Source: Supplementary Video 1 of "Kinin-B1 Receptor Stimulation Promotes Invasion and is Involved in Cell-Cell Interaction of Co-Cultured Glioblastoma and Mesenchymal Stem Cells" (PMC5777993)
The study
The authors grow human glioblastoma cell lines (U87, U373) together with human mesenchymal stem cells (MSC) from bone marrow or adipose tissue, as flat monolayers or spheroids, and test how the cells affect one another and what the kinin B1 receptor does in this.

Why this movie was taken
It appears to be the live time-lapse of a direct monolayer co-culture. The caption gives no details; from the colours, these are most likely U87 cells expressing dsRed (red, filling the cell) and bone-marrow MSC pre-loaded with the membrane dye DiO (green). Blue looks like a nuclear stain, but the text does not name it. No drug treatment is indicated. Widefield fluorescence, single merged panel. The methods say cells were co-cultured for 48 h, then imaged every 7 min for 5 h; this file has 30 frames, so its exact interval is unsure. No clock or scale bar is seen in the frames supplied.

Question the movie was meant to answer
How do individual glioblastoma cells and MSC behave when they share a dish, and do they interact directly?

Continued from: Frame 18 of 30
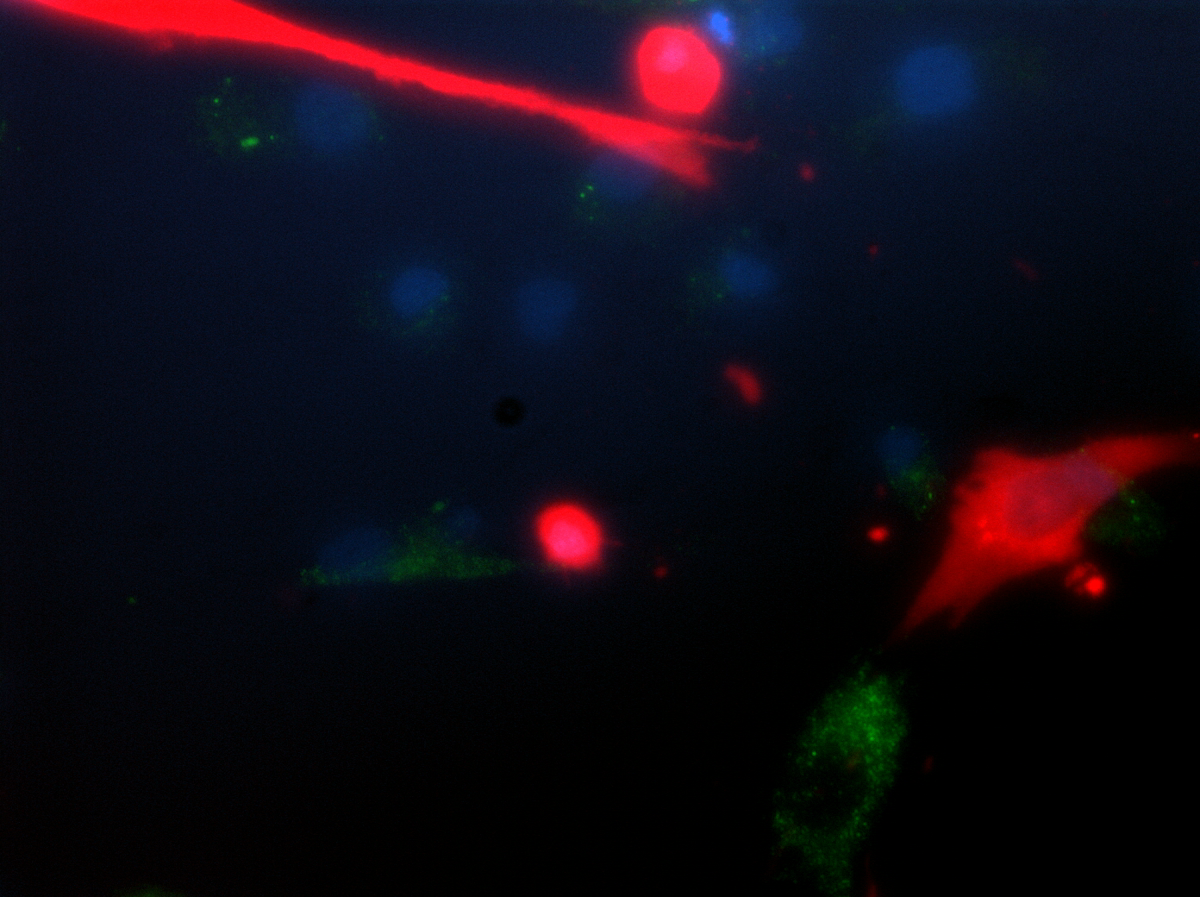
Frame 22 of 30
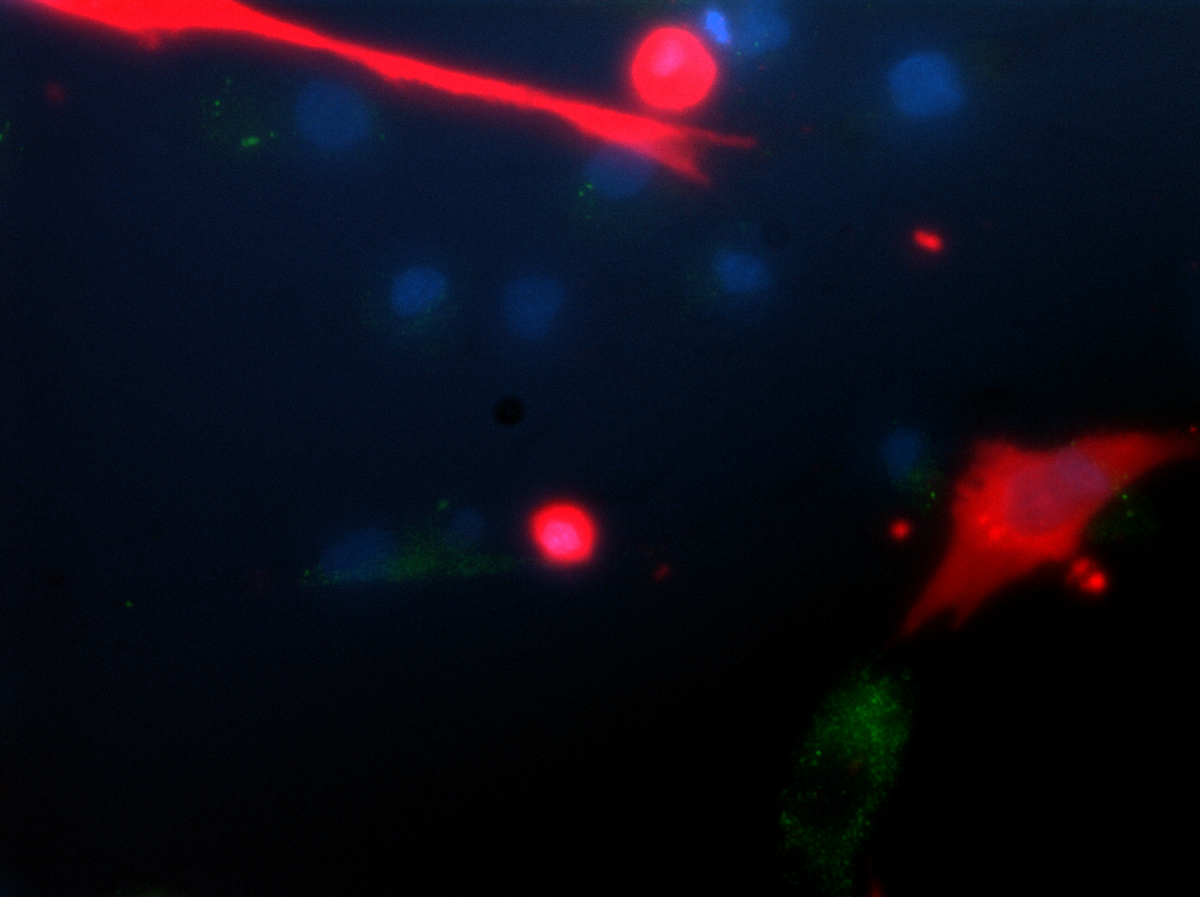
The two rounded glioblastoma cells have entered a stable rounded state: neither divides, respreads or fragments. The compact cell goes from slightly oval to nearly circular, as expected if cortical tension remains even after adhesions are lost. Its nucleus has stopped shrinking at about 40% of its early area and is far brighter, so the chromatin is compacted, with no plate or separating chromosomes. It has been rounded for about ten frames, probably an hour or more. Glioblastoma cells of another line take about 50 min from rounding to chromosome separation [PMC8306299], so normal division becomes somewhat less likely for it, and mitotic delay, stress-related detachment or early death more so. The upper cell rounded too recently to judge.

Tension is also building in the layer. The unlabelled central nucleus and a DiO-bearing neighbour creep toward the far side, whose cells stay put. A large DiO-bearing cell at the upper edge loses about a quarter of its nuclear area, as if it were losing spread.

One small DsRed-bearing fragment moves steadily, frame by frame, toward the larger tumour cell, while other fragments appear and vanish in open space like floating debris. Its slow, directed path suggests that it is attached, perhaps pulled by a thin tether or carried on a cell surface too faint to see. It has not reached the tumour cell, so uptake is not shown. That tumour cell keeps its spread shape and spike, without visible fusion. DiO weakens in several cells, most simply through bleaching.

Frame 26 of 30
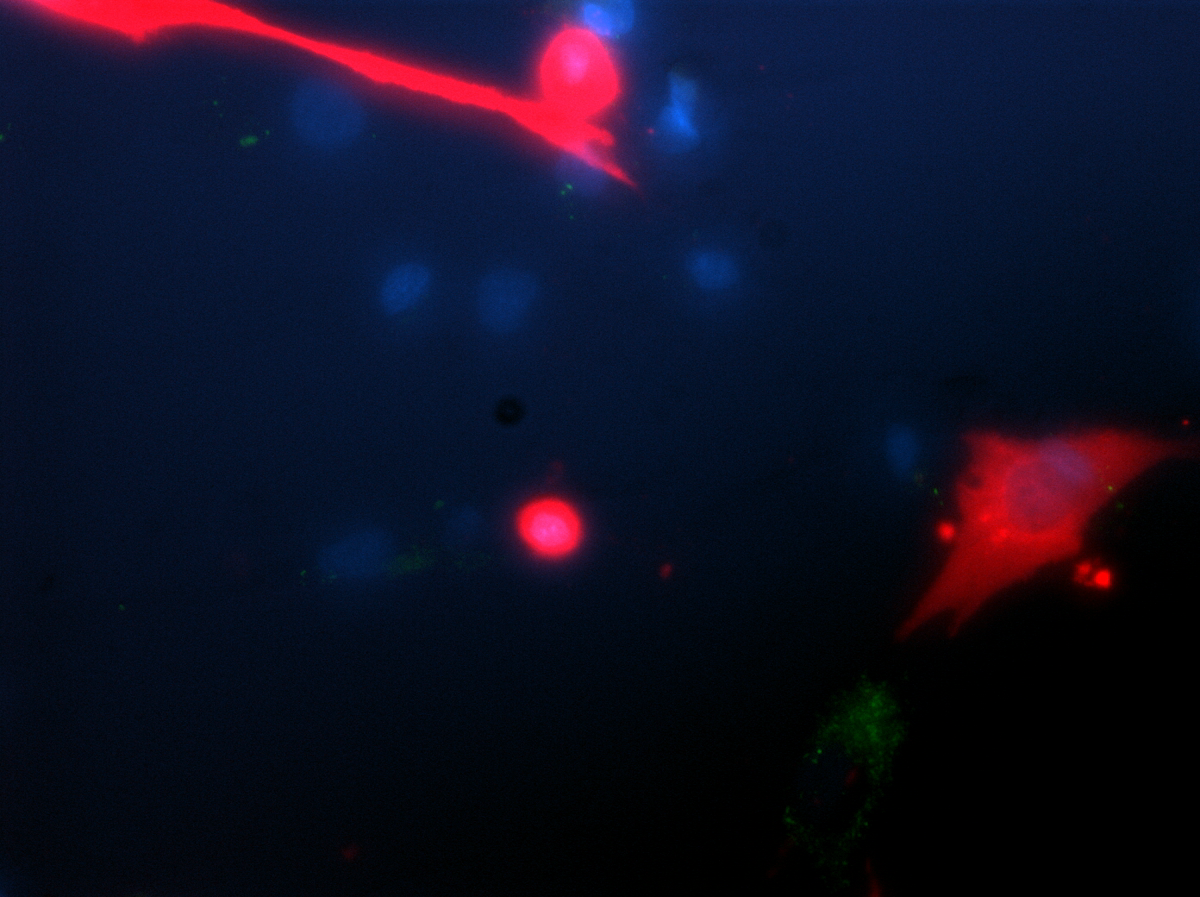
A DiO-bearing cell at the upper edge of the group, so presumably an MSC, appears to lose its far anchorage and recoil. Its nucleus jumps about two nuclear diameters toward the upper tumour cells between frames 22 and 23, turns narrow and indented, then slows. Fast-then-slow movement fits release of stored contractile tension, and the folded nucleus fits a collapsing, less spread cell. In the same frame the forked tip of the long tumour process snaps back and the rounded upper tumour cell and the nucleus above it shift the same way, but less, while the larger tumour cell barely moves, so this is not stage drift. The cells are probably mechanically linked directly or through shared matrix.

The upper rounded cell presses into an ovoid against the long process, so its stable sphere was temporary; overlap hides whether they adhere. The compact cell remains round and undivided, and slides slowly toward the DiO-rich cell.

Within the larger tumour cell's outline, the DiO-bearing cell's nucleus slides across the tumour nucleus until the two overlap. They therefore lie at different heights, as expected of two overlapping cells. The tracked DsRed-bearing fragment reaches this tumour cell's margin, without visible engulfment. DiO dims in several cells together, favouring bleaching or a focus change over dye transfer.

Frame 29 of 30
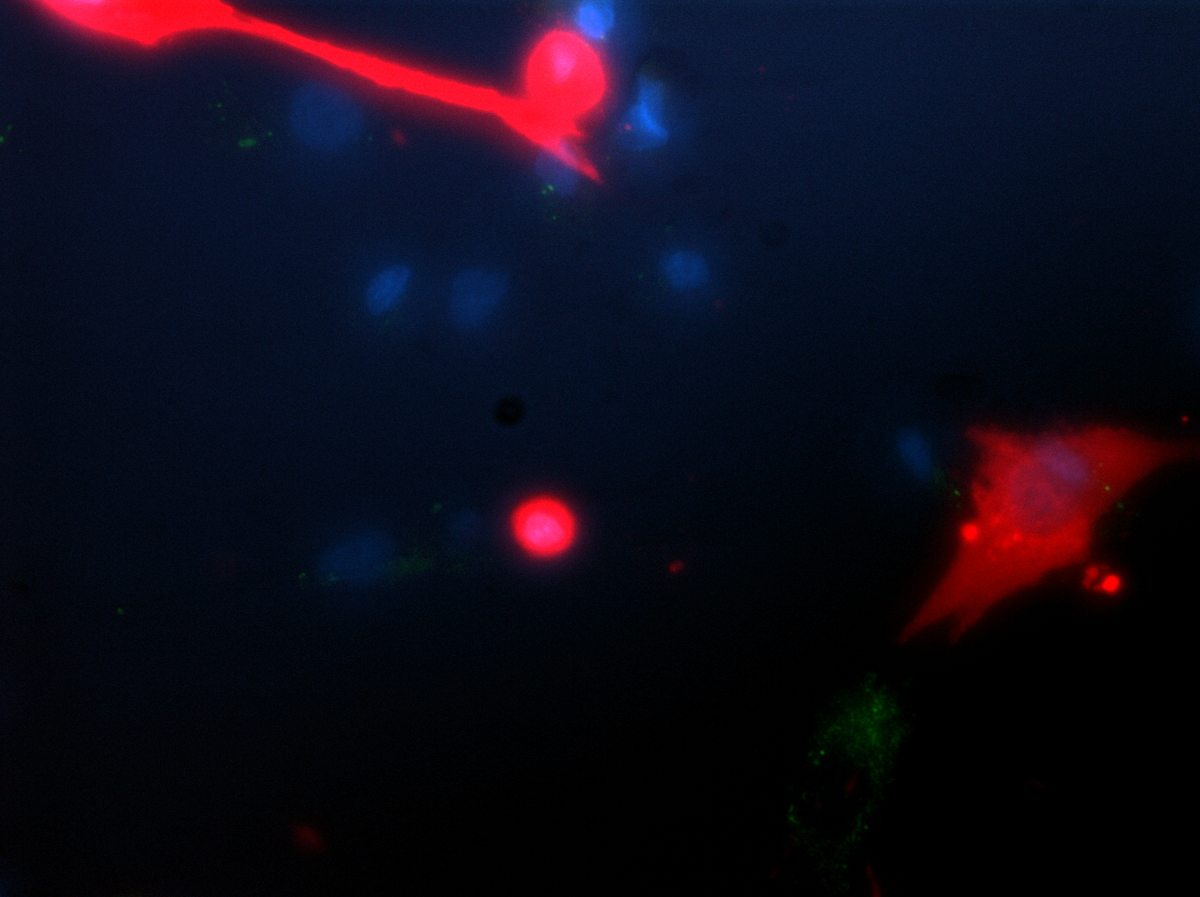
The cells between the two tumour groups are being drawn together in one direction, away from the larger tumour cell, and the movement has sped up. The folded nucleus, the forked tip of the long tumour process, the nucleus beneath it with its DiO puncta, and the central nuclei advance steadily in each frame, while cells on the far side and the DiO-rich cell barely move. The unlabelled central nucleus crept this way before the recoil and now moves about three times faster. This differential shift excludes stage drift. Sustained actomyosin pulling through cell contacts or shared matrix is probable, and the recoil would then be one abrupt step in a longer contraction. Several of these nuclei also become smaller and narrower, as expected of cells losing spread area.

The small DiO-bearing cell shifts the opposite way, toward the larger tumour cell, then stops, its nucleus becoming narrow. The tracked DsRed-bearing fragment also moves that way and now overlies the tumour cell's margin. It had covered most of the distance while that DiO-bearing cell's nucleus stood still, so it was probably not simply carried by that cell body; a tether or matrix is likelier. Uptake is not resolved.

The compact cell remains round and undivided, weakening normal mitosis further. No fusion or clear dye transfer is visible.

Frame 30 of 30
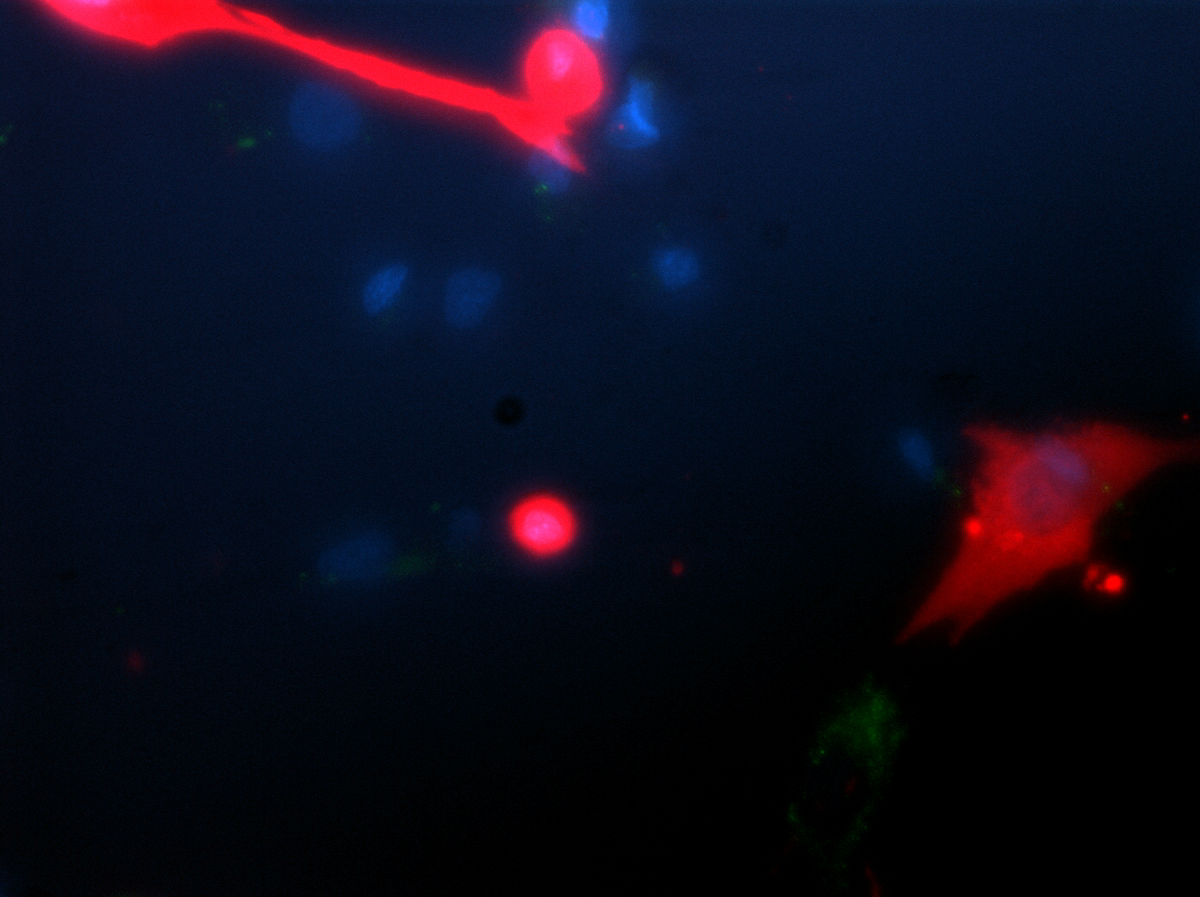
The cells between the two tumour groups are still being drawn together. The forked tip of the long tumour process and the folded nucleus move most. The DiO-bearing central nucleus and the nucleus beneath the fork follow in the same direction, while the pair of nuclei ahead of them moves less and the far-side cells hardly at all. This falling displacement means the layer is shortening, as expected if actomyosin tension pulls through cell contacts or shared matrix against cells that remain anchored. Which cell generates the pull cannot be told.

The larger tumour cell stays spread beside the small DiO-bearing cell, with the DsRed-bearing fragment still at its margin and no resolved uptake. Both rounded tumour cells end the movie undivided, each with a small, bright, compacted nucleus. The compact one has been round for some twenty frames, probably over two hours, so mitotic arrest, stress-related detachment or early death is likelier than normal division; its nucleus is condensed but not fragmented.

Overall, the movie supports close apposition, some of it lasting and some withdrawn, and probable mechanical coupling, but demonstrates neither fusion nor dye transfer.

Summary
Glioblastoma cells and presumed MSC form a loosely connected, adherent layer in which actomyosin tension probably balances anchorage. DsRed shows whole tumour-cell shape; DiO marks MSC membranes, mostly as internalised puncta. Frame intervals of 7–10 minutes are assumed; the movie shows no clock.

At the start, tumour cells already abut or overlap DiO-bearing cells. By frame 11 (about 1.2–1.7 h), the compact tumour cell has retracted and rounded beside its DiO-rich neighbour. The upper tumour cell peels off an adjacent tumour process, its last bridge breaking at frames 9–10, reels in its slender process by frame 13 and becomes spherical by frame 18 (about 2–2.8 h). Both nuclei compact: the compact cell's loses about 60% of its area by frame 22. Neither cell divides. The larger tumour cell stays spread, but by frame 17 it withdraws the lobe that overlay a DiO-rich cell.

Central nuclei creep in one direction before frame 22. At frame 23 (about 2.6–3.7 h), a DiO-bearing cell recoils and its nucleus folds. Through frame 30 (about 3.4–5 h), the long tumour process shortens and nearby nuclei are drawn the same way, faster than before, while other cells hold position, so tension probably passes between cells or through shared matrix. DiO fades almost completely, most simply by bleaching.

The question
The movie answers partly. Tumour cells shorten, round or stay spread, whereas most DiO-bearing cells hold position until the late contraction. Close apposition is clear: the compact tumour cell stays beside the DiO-rich cell throughout and slides back toward it after frame 7, whereas the larger tumour cell gives up most of its overlap in frames 13–17. Tumour cells thus part from each other as well as from DiO-bearing cells. Coordinated displacement in frames 23–30 supports mechanical interaction, but does not show whether cells or matrix carry the force.

Fusion, engulfment and dye transfer are not shown; widefield overlap and fading DiO make them hard to detect or exclude. A single field without monocultures cannot show whether MSC cause the tumour cells' behaviour, and cell identities are inferred. The paper's second movie also shows DiO fading and a tumour cell rounding, so neither is peculiar to this field, but it is not a tumour-only control.

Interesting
1. Two tumour cells round in turn, with compacted nuclei and no division (frames 7–30). This could be mitotic delay, stress detachment, early death or light damage. The rounding and nuclear compaction are certain; their cause is not. Round-up to chromosome separation takes about 50 min in another glioblastoma line [PMC8306299], and strong light prolongs mitosis in other human cells [PMC10620154]. Test with a chromatin reporter, phospho-histone H3 and caspase probes, lower light and tumour-only cultures.

2. Part of the layer contracts together, slowly at first and faster after the recoil, and several nuclei lacking surrounding DsRed shrink or narrow (frames 14–30). Cells may be losing spread area while pulling through contacts or matrix, or sharing a response to imaging stress. I am confident of the movement, moderately of mechanical coupling. Test with traction microscopy, laser cutting, myosin inhibition and labelled fibronectin or N-cadherin.

3. Two nuclei lie within the larger tumour cell's outline. They start side by side and end overlapping (frames 1–30), and the tumour cell withdraws from the DiO-rich region without taking the dye along. An overlapping MSC at another height is therefore likeliest; cell-in-cell uptake or earlier fusion is less likely but not excluded. The elongated DiO-rich body also has two unequal nuclei, so it may be two cells. Test with confocal stacks, distinct genetically encoded nuclear and membrane markers, and genotyping of isolated double-positive cells.

